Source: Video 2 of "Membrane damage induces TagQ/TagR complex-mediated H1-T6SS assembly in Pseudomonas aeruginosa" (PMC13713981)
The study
The authors ask how P. aeruginosa senses membrane damage and links it to assembly of its anti-bacterial H1-T6SS, a contractile secretion machine. They study the proposed sensor proteins TagQ, TagR, TagS and TagT and the kinase PpkA.

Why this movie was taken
TagS/TagT resembles an ABC transporter. This strain (ΔretS tssB1-mNG tagT K44A) carries a Walker A mutation in TagT reported earlier to stop ATP hydrolysis in vitro; ΔretS raises H1-T6SS expression. Green is the sheath protein TssB1 fused to mNeonGreen, used to see sheath assembly and contraction. Live bacteria lie on an agarose pad. Two clips appear to run one after the other, numbered top left: 1, untreated; 2, treated with 20 µg/ml polymyxin B, a membrane-damaging peptide. They show different fields. Each is 30 frames, one every 3 s (about 1.5 min), contrast enhanced and enlarged 2x. No clock is printed. Scale bar 2 µm.

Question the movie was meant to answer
What sheath activity, if any, do these mutant cells show with and without polymyxin B?

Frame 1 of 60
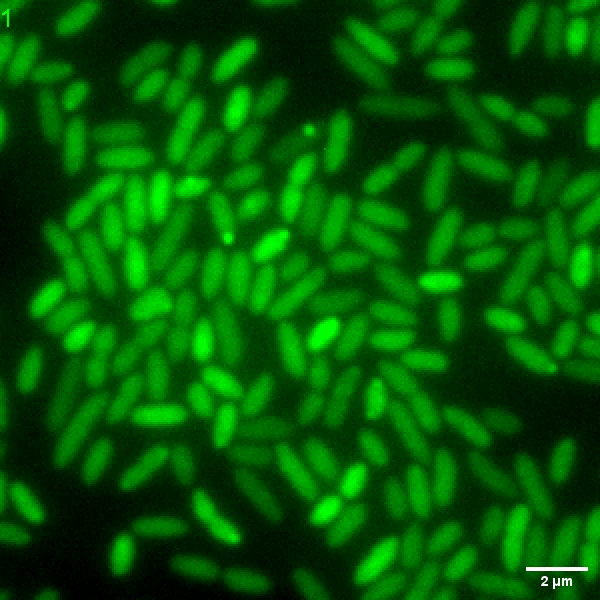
These P. aeruginosa cells hold a loaded but apparently idle H1-T6SS: TssB1-mNeonGreen fills the cytoplasm of nearly every rod evenly, as expected of unassembled sheath subunits. In a working machine, known from other studies, a membrane complex and baseplate anchor at the envelope, and TssB1 and TssC1 polymerise around an Hcp tube into a sheath reaching across the cell. Contraction within milliseconds drives the tube and its effectors outward, then ClpV1 recycles the sheath. Upstream, TagQ, TagR and TagS/TagT are thought to relay envelope damage to PpkA, which phosphorylates Fha1 to promote assembly. Here the TagT Walker A mutation should block ATP hydrolysis, so the experiment asks whether sheaths still assemble, first untreated and then under polymyxin B.

In this untreated frame I see no clear sheath spanning a cell. Brightness differs among cells, probably reflecting unequal TssB1 levels, while several pinched rods look to be dividing. Two compact foci stand out, one at the pole of a rod and one beside a dim cell, with a fainter one at another pole. They could be polar aggregates, contracted sheaths or short assemblies; one time point cannot separate these. A stable focus would favour aggregate, while growth followed by sudden shortening would mean firing.

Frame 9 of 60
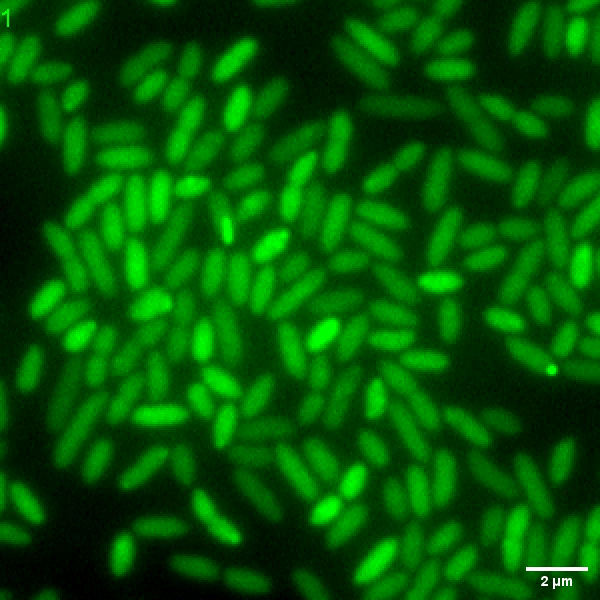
The H1-T6SS is cycling in a few cells, so "apparently idle" was too strong, and aggregate becomes unlikely for the foci. In the dim cell, the polar focus is a sheath still being built: it brightens and lengthens to about 0.5 µm within 6 s, then shortens within one 3 s step, as expected of contraction. It holds for about 6 s and has almost vanished by 24 s while the cytoplasm brightens. This fits disassembly that returns TssB1 to the soluble pool, probably by ClpV1.

A second rod loses most of its polar focus, then forms a rod-like sheath about 0.8 µm long from the same end within about 9 s while its cytoplasm dims, as if subunits were drawn into the polymer. Cells with intact TagT, prodded with a force probe, took 9 ± 3 s from first signal to contraction (PMC11881912), so growth looks normal. Reuse of that pole suggests a retained membrane complex or baseplate. In the cell with the faint focus, a bright, elongated structure appears within one 3 s step, rounds up, then shrinks. That suggests assembly, contraction and recycling, though firing itself is too fast to resolve.

Most cells remain diffuse. If this mutation blocks TagT's ATP hydrolysis in vivo, such hydrolysis is not strictly required for basal assembly; the damage response remains untested.

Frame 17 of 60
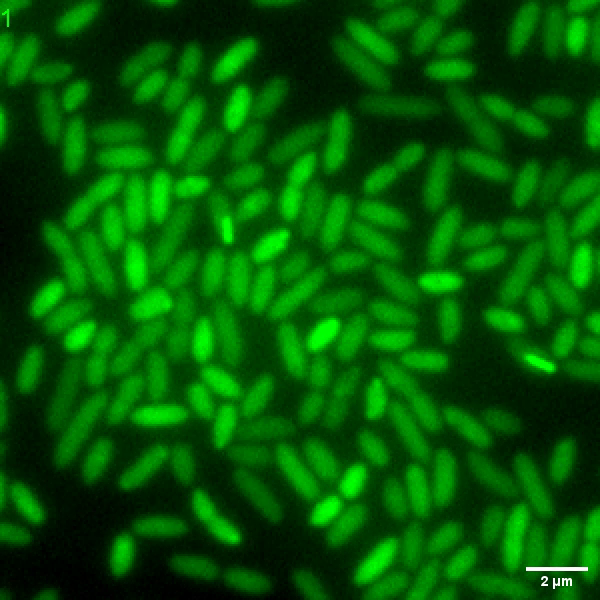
The H1-T6SS is now repeating its cycle at the same poles of two cells, which strengthens the case for a retained assembly site; several rounds at one site are also known in P. aeruginosa with intact TagT (PMC6657622). In the rod whose structure had rounded up, the polar focus keeps fading for about 9 s, as expected of sheath disassembly. It then brightens and lengthens into a sheath about 1 µm long within roughly 12-15 s, while the surrounding cytoplasm dims by about a third. This single polymer therefore probably takes up much of the cell's free TssB1. Growth slows from about 0.25 µm to 0.1 µm per 3 s step but has not visibly stopped, perhaps because free subunits are running low or the far end is nearing the envelope.

The other cell's earlier sheath shortens within one 3 s step, consistent with contraction, and shrinks to a small polar remnant. A new sheath about 0.8 µm long then grows from that end within about 9 s.

Nearly all other cells stay diffuse, including the neighbour abutting the first cell's active pole. Basal assembly is thus rare but repetitive, perhaps reflecting local activation that persists in those two cells.

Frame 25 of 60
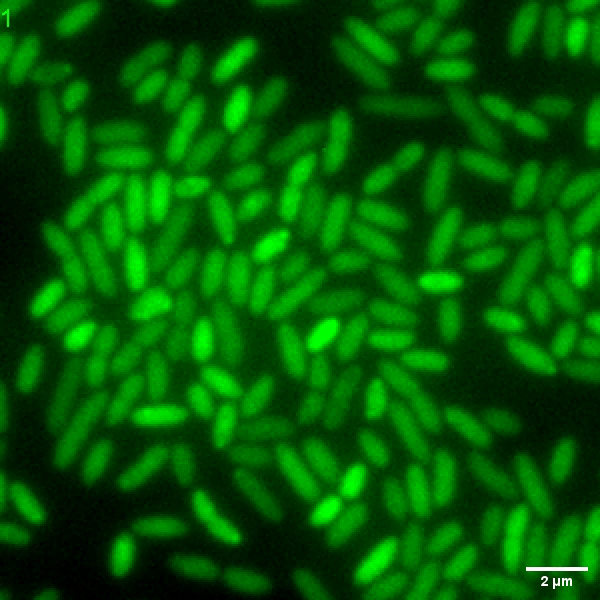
The H1-T6SS completes its cycle in both active cells: each sheath contracts, is dismantled, and returns its TssB1 to the cytoplasm. In the rod with the 1 µm sheath, the polymer shortens to roughly two thirds of its length and looks slightly thicker within one 3 s step, as expected of firing. It does so in the very step after its longest state, so it hardly waited once extended. The contracted sheath stays against the same pole, consistent with anchoring there by its baseplate and membrane complex. It then shrinks to a round focus and almost vanishes over about 18 s, while the cell's cytoplasm brightens again. That recovery supports the view that the earlier dimming was TssB1 drawn into the polymer, not bleaching or leakage.

The second cell's sheath contracts in the same step and is dismantled alongside it, probably by coincidence, since the cells are not touching. Fast contraction and slow disassembly suggest that ClpV1 recycling works without normal TagT ATPase activity. Elsewhere cells remain diffuse, with no clear new sheath.

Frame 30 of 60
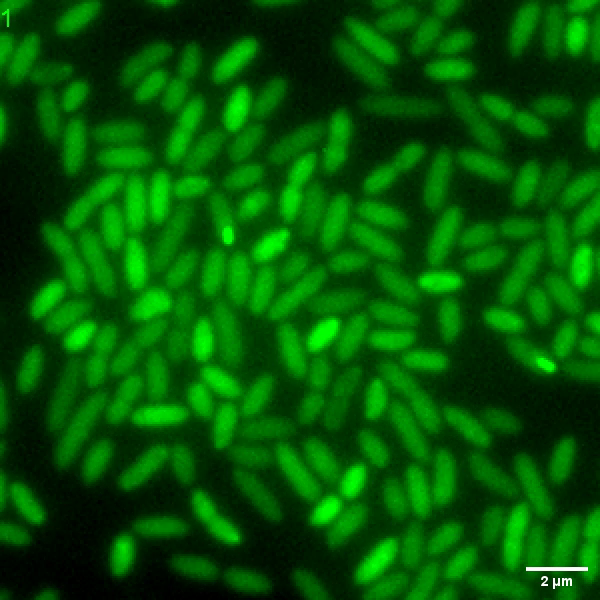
The same two cells reload their H1-T6SS at the poles they used before, so recycled TssB1 is probably going straight into new rounds of assembly. In one rod, the faint polar remnant brightens into a focus within 3 s, then lengthens into a sheath roughly 0.8 µm long over the next 6 s while the cytoplasm dims. By the next step the sheath is clearly shorter and thicker against the pole, consistent with contraction. This is the third round in that cell to grow for about 9 s, reach about 0.8 µm and shorten within 3 s of its longest state. Contraction therefore seems to follow closely on full extension, with no long wait for a separate trigger.

The other rod starts about 9 s later. A polar focus appears and then elongates to about 0.7 µm, and its cytoplasm darkens as subunits enter the polymer. This lag supports independent timing in the two cells.

Their neighbours stay diffuse. In this untreated clip the TagT K44A strain thus shows rare but repeated firing, which probably needs local activation or a persistent baseplate more than TagT ATP hydrolysis.

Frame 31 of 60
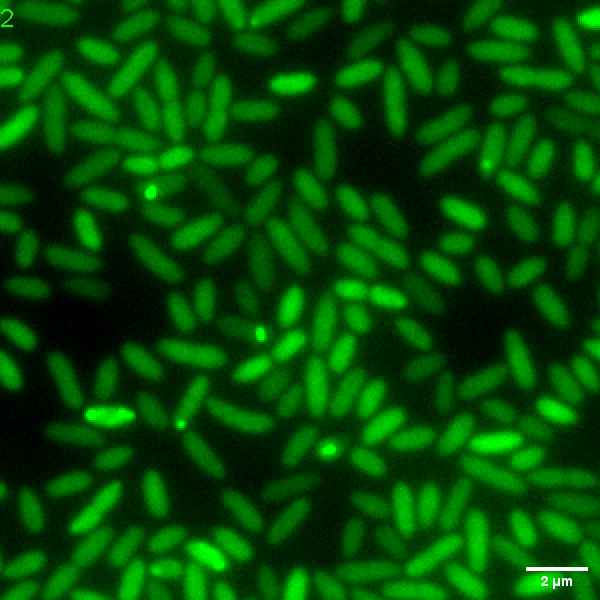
This is a different field, now exposed to polymyxin B, so these cells cannot be compared one to one with the last frame. Polymyxin B binds lipid A and disrupts the outer membrane, and in other work it provokes H1-T6SS firing in P. aeruginosa, the response TagT is proposed to relay. The TagT K44A cells show no widespread assembly here: most rods keep TssB1 evenly soluble, and keeping that cytoplasmic protein argues against gross lysis so far.

A handful of cells carry compact foci, mostly at a pole. Two lie in noticeably dim rods, as expected if a sheath has taken up much of the free TssB1. One very bright rod has concentrated TssB1 at both ends, which could be two sheaths or aggregates in an overloaded or damaged cell.

Foci are somewhat more numerous than at the untreated start, but one frame of another field cannot show induction. Repeated growth and shortening would identify working sheaths.

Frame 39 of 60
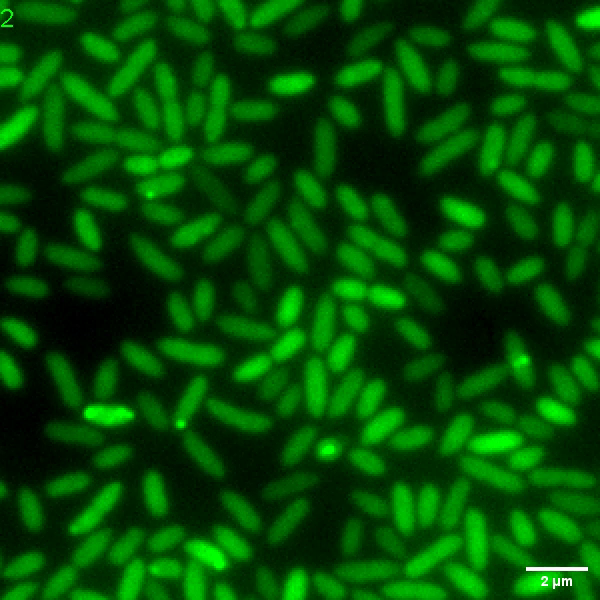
The H1-T6SS is working in a few polymyxin-treated cells, but the population has not responded. In one dim rod, a sheath lying across the cell near its pole holds for about 6 s, collapses to a round focus at the envelope within one 3 s step, and is almost gone 6 s later. In the other dim rod the focus shrinks over about 24 s to a small remnant. Both cytoplasms brighten, so these were probably contracting or contracted sheaths being dismantled, with TssB1 returning to the soluble pool. A third rod's polar focus brightens within 3 s, holds for about 6 s, then fades, a short assembly and recycling round.

One previously diffuse rod starts a new sheath away from its poles: a focus appears within 3 s, reaches about 0.6 µm across the cell's width as the cytoplasm dims, shortens in the next step, holds for about 9 s and is now shrinking. Baseplates can thus probably form along the side wall.

Three other cells, including the very bright rod, keep their foci almost unchanged, which favours aggregates or stalled assemblies. Nearly all remaining cells stay diffuse and intact, so activity looks close to basal. This could mean a weakened damage response, but an early burst that has already passed or little peptide reaching these cells would look the same.

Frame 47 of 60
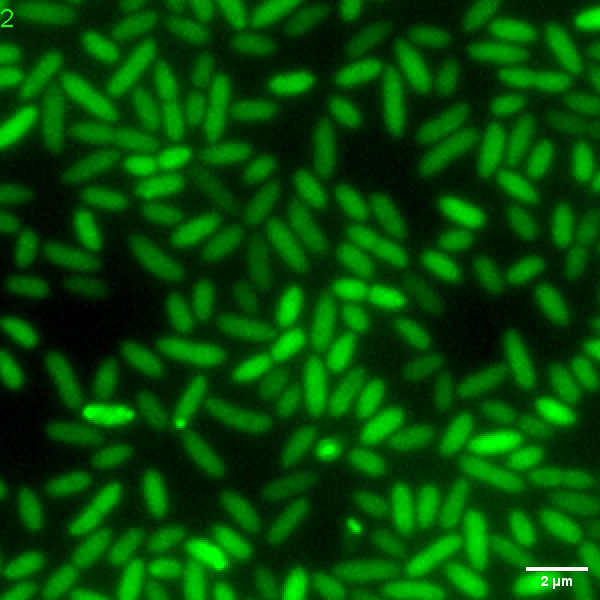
The H1-T6SS finishes three earlier cycles and begins one new round, so activity under polymyxin B stays sparse. In the rod with the side-wall structure, the sheath breaks down within about 12 s, passing through separate weak spots, and the cytoplasm brightens to an even level. The short-lived polar focus vanishes within a few seconds, and the remnant in the once-dim rod fades away too, again consistent with recycling.

A small, previously diffuse rod provides the clearest full sequence in this clip. Its sheath starts as a focus near one pole and extends within about 6 s to roughly 0.7 µm, a little over half the cell's length. Its cytoplasm darkens until the cell is hard to see, so most of its TssB1 has probably entered this one polymer. Within the next 3 s step the sheath shortens to about 0.5 µm and becomes brighter near the end where it began, as expected of contraction. It has shrunk only slightly since.

The three unchanging foci persist, further favouring aggregates or stalled assemblies. Nearly all other rods keep soluble TssB1, so the mutant assembles and apparently fires sheaths but shows no population-wide response to the peptide.

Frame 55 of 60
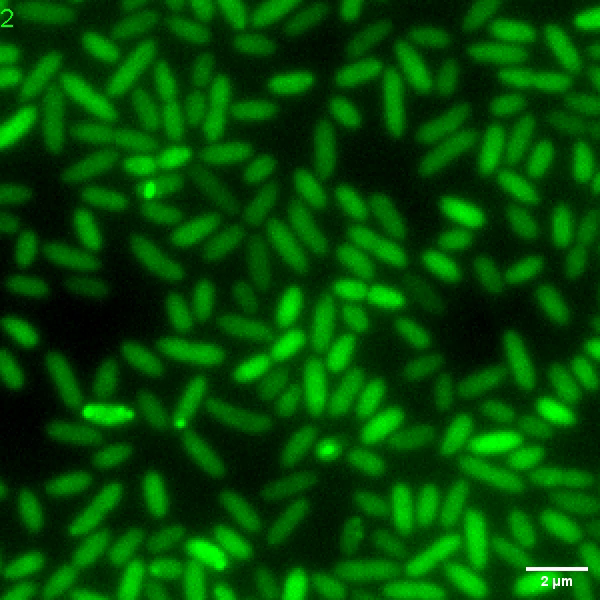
The H1-T6SS finishes one round and starts another, still in single cells. In the small rod that apparently fired, the contracted sheath breaks into two or three foci within 3 s. These fade over about 20 s while the cytoplasm refills enough to make the whole cell visible again, leaving only a faint speck. Fragmentation followed by recovery suggests that the sheath is dismantled, probably by ClpV1, from several pieces rather than steadily from one end.

One of the rods that began this clip dim, and had since refilled evenly with TssB1, reloads close to the pole it used before. Within 6 s a bright sheath about 0.6 µm long lies across its width there, and its cytoplasm dims. It is shorter and thicker 3 s later, consistent with contraction. Reuse of nearly the same place after some 20-30 s without a clear focus shows that site memory, or renewed local activation, also occurs under the peptide.

The three persistent foci remain. Nearly all other cells keep soluble TssB1 without visible lysis, so over about 72 s of this clip polymyxin B has triggered no broad assembly in the TagT mutant.

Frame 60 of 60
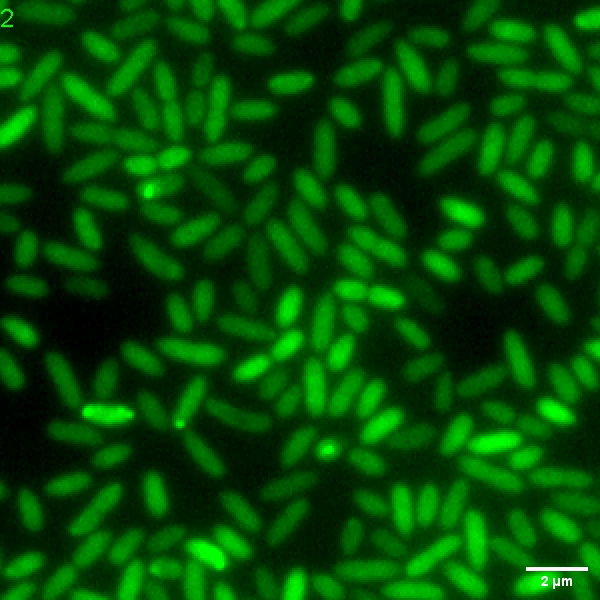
The H1-T6SS winds down its last visible rounds, and no new sheath starts in this field. The contracted sheath across one rod near its pole persists almost unchanged for about 15 s, at 0.5-0.6 µm, and only begins to lose signal in the last few seconds. That rod's cytoplasm stays dim, so most of its TssB1 is still locked in the polymer and recycling has barely begun. In the small rod that apparently fired, the last specks disappear and TssB1 fills the cytoplasm evenly again, so its recycling looks complete. The three persistent foci remain, as expected of aggregates or stalled assemblies.

Under polymyxin B, about five of roughly 200 TagT K44A cells cycled sheaths, against three of a similar number untreated; one field each cannot show whether that difference is real. The mutant therefore retains assembly, apparent firing and recycling. It shows no broad response within these 90 s, but that alone cannot place TagT ATP hydrolysis in the damage signal. In cells with intact TagT the response to a related peptide starts within a minute and declines over minutes, and slow agarose-pad preparation probably catches only the decline (PMC11881912).

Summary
The H1-T6SS is a reloadable contractile machine: TssB1 and its partner TssC1 polymerise from a baseplate into a sheath, which contracts to drive out the Hcp tube; ClpV1 is then known to recycle the subunits. In this TagT K44A strain, nearly all cells kept TssB1 soluble throughout.

Untreated (0-87 s), three of roughly 200 cells were active. One lengthened, contracted and dismantled a short polar sheath by 24 s. Two repeatedly built polar sheaths 0.8-1 µm long, shortened them within 3 s of their longest state, dismantled them by 72 s, and reloaded at the same poles. Their cytoplasm dimmed during growth and recovered during disassembly.

Under polymyxin B (another field, its own 0-87 s), about five of roughly 200 cells were active. Two dim rods dismantled sheaths, one by about 15 s and one by about 40 s. One rod ran a short polar round and another built a sheath across its width. A small rod built and contracted a sheath by about 39 s and refilled by 87 s. One of the dim rods reassembled near its original pole from about 66 s and still held that sheath at the end. Three foci never cycled.

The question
Both clips show rare sheath assembly, apparent contraction and recycling, with no population-wide response to polymyxin B. Frames 1-30 show untreated activity, best at 8-10, 17-18 and 27-29; frames 31-60 show treated activity, best at 32-39, 41-48 and 53-55.

If K44A abolishes hydrolysis in vivo, TagT ATP hydrolysis is not needed to assemble, contract or recycle sheaths. Growth of about 9 s per round matches the 9 ± 3 s reported with intact TagT (PMC11881912).

Its role in damage signalling is not settled here. In the authors' own parental clip with the same peptide dose, roughly a quarter of about 140 cells carry cycling sheaths, against a few per cent in their untreated clip, so this mutant field looks quieter. Yet the authors' caption describes the mutant's activity as similar to the parental strain, which argues against a need for hydrolysis. Different fields, time since dosing and cell crowding could explain the gap; the response is known to decline within minutes (PMC11881912). One field per condition cannot decide. Matched counts from many fields at a fixed time after dosing, with a membrane-damage dye, would.

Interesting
1. Single cells reuse a site. Two untreated rods and one treated rod reassembled sheaths at or near the same pole, as also seen with intact TagT (PMC6657622). A membrane complex or baseplate may persist, or local activation may last. Reuse is fairly certain, its cause is not. Co-imaging TssB1 with a labelled membrane-complex or baseplate protein and Fha1 would separate these.

2. One sheath visibly drains the free TssB1 pool (frames 17 and 44), so subunit supply may limit sheath length or number. Depletion is convincing, limitation is a guess. Titrating TssB1 and TssC1 together while measuring sheath length and number would test it.

3. Three treated cells kept foci that did not cycle (frames 31, 47, 60). They could be aggregates, stalled sheaths or, in the round cell, a rod seen end-on. I am unsure, and a link to polymyxin is unproven. Longer imaging with labelled ClpV1, a viability dye, photobleaching and matched untreated fields would help.

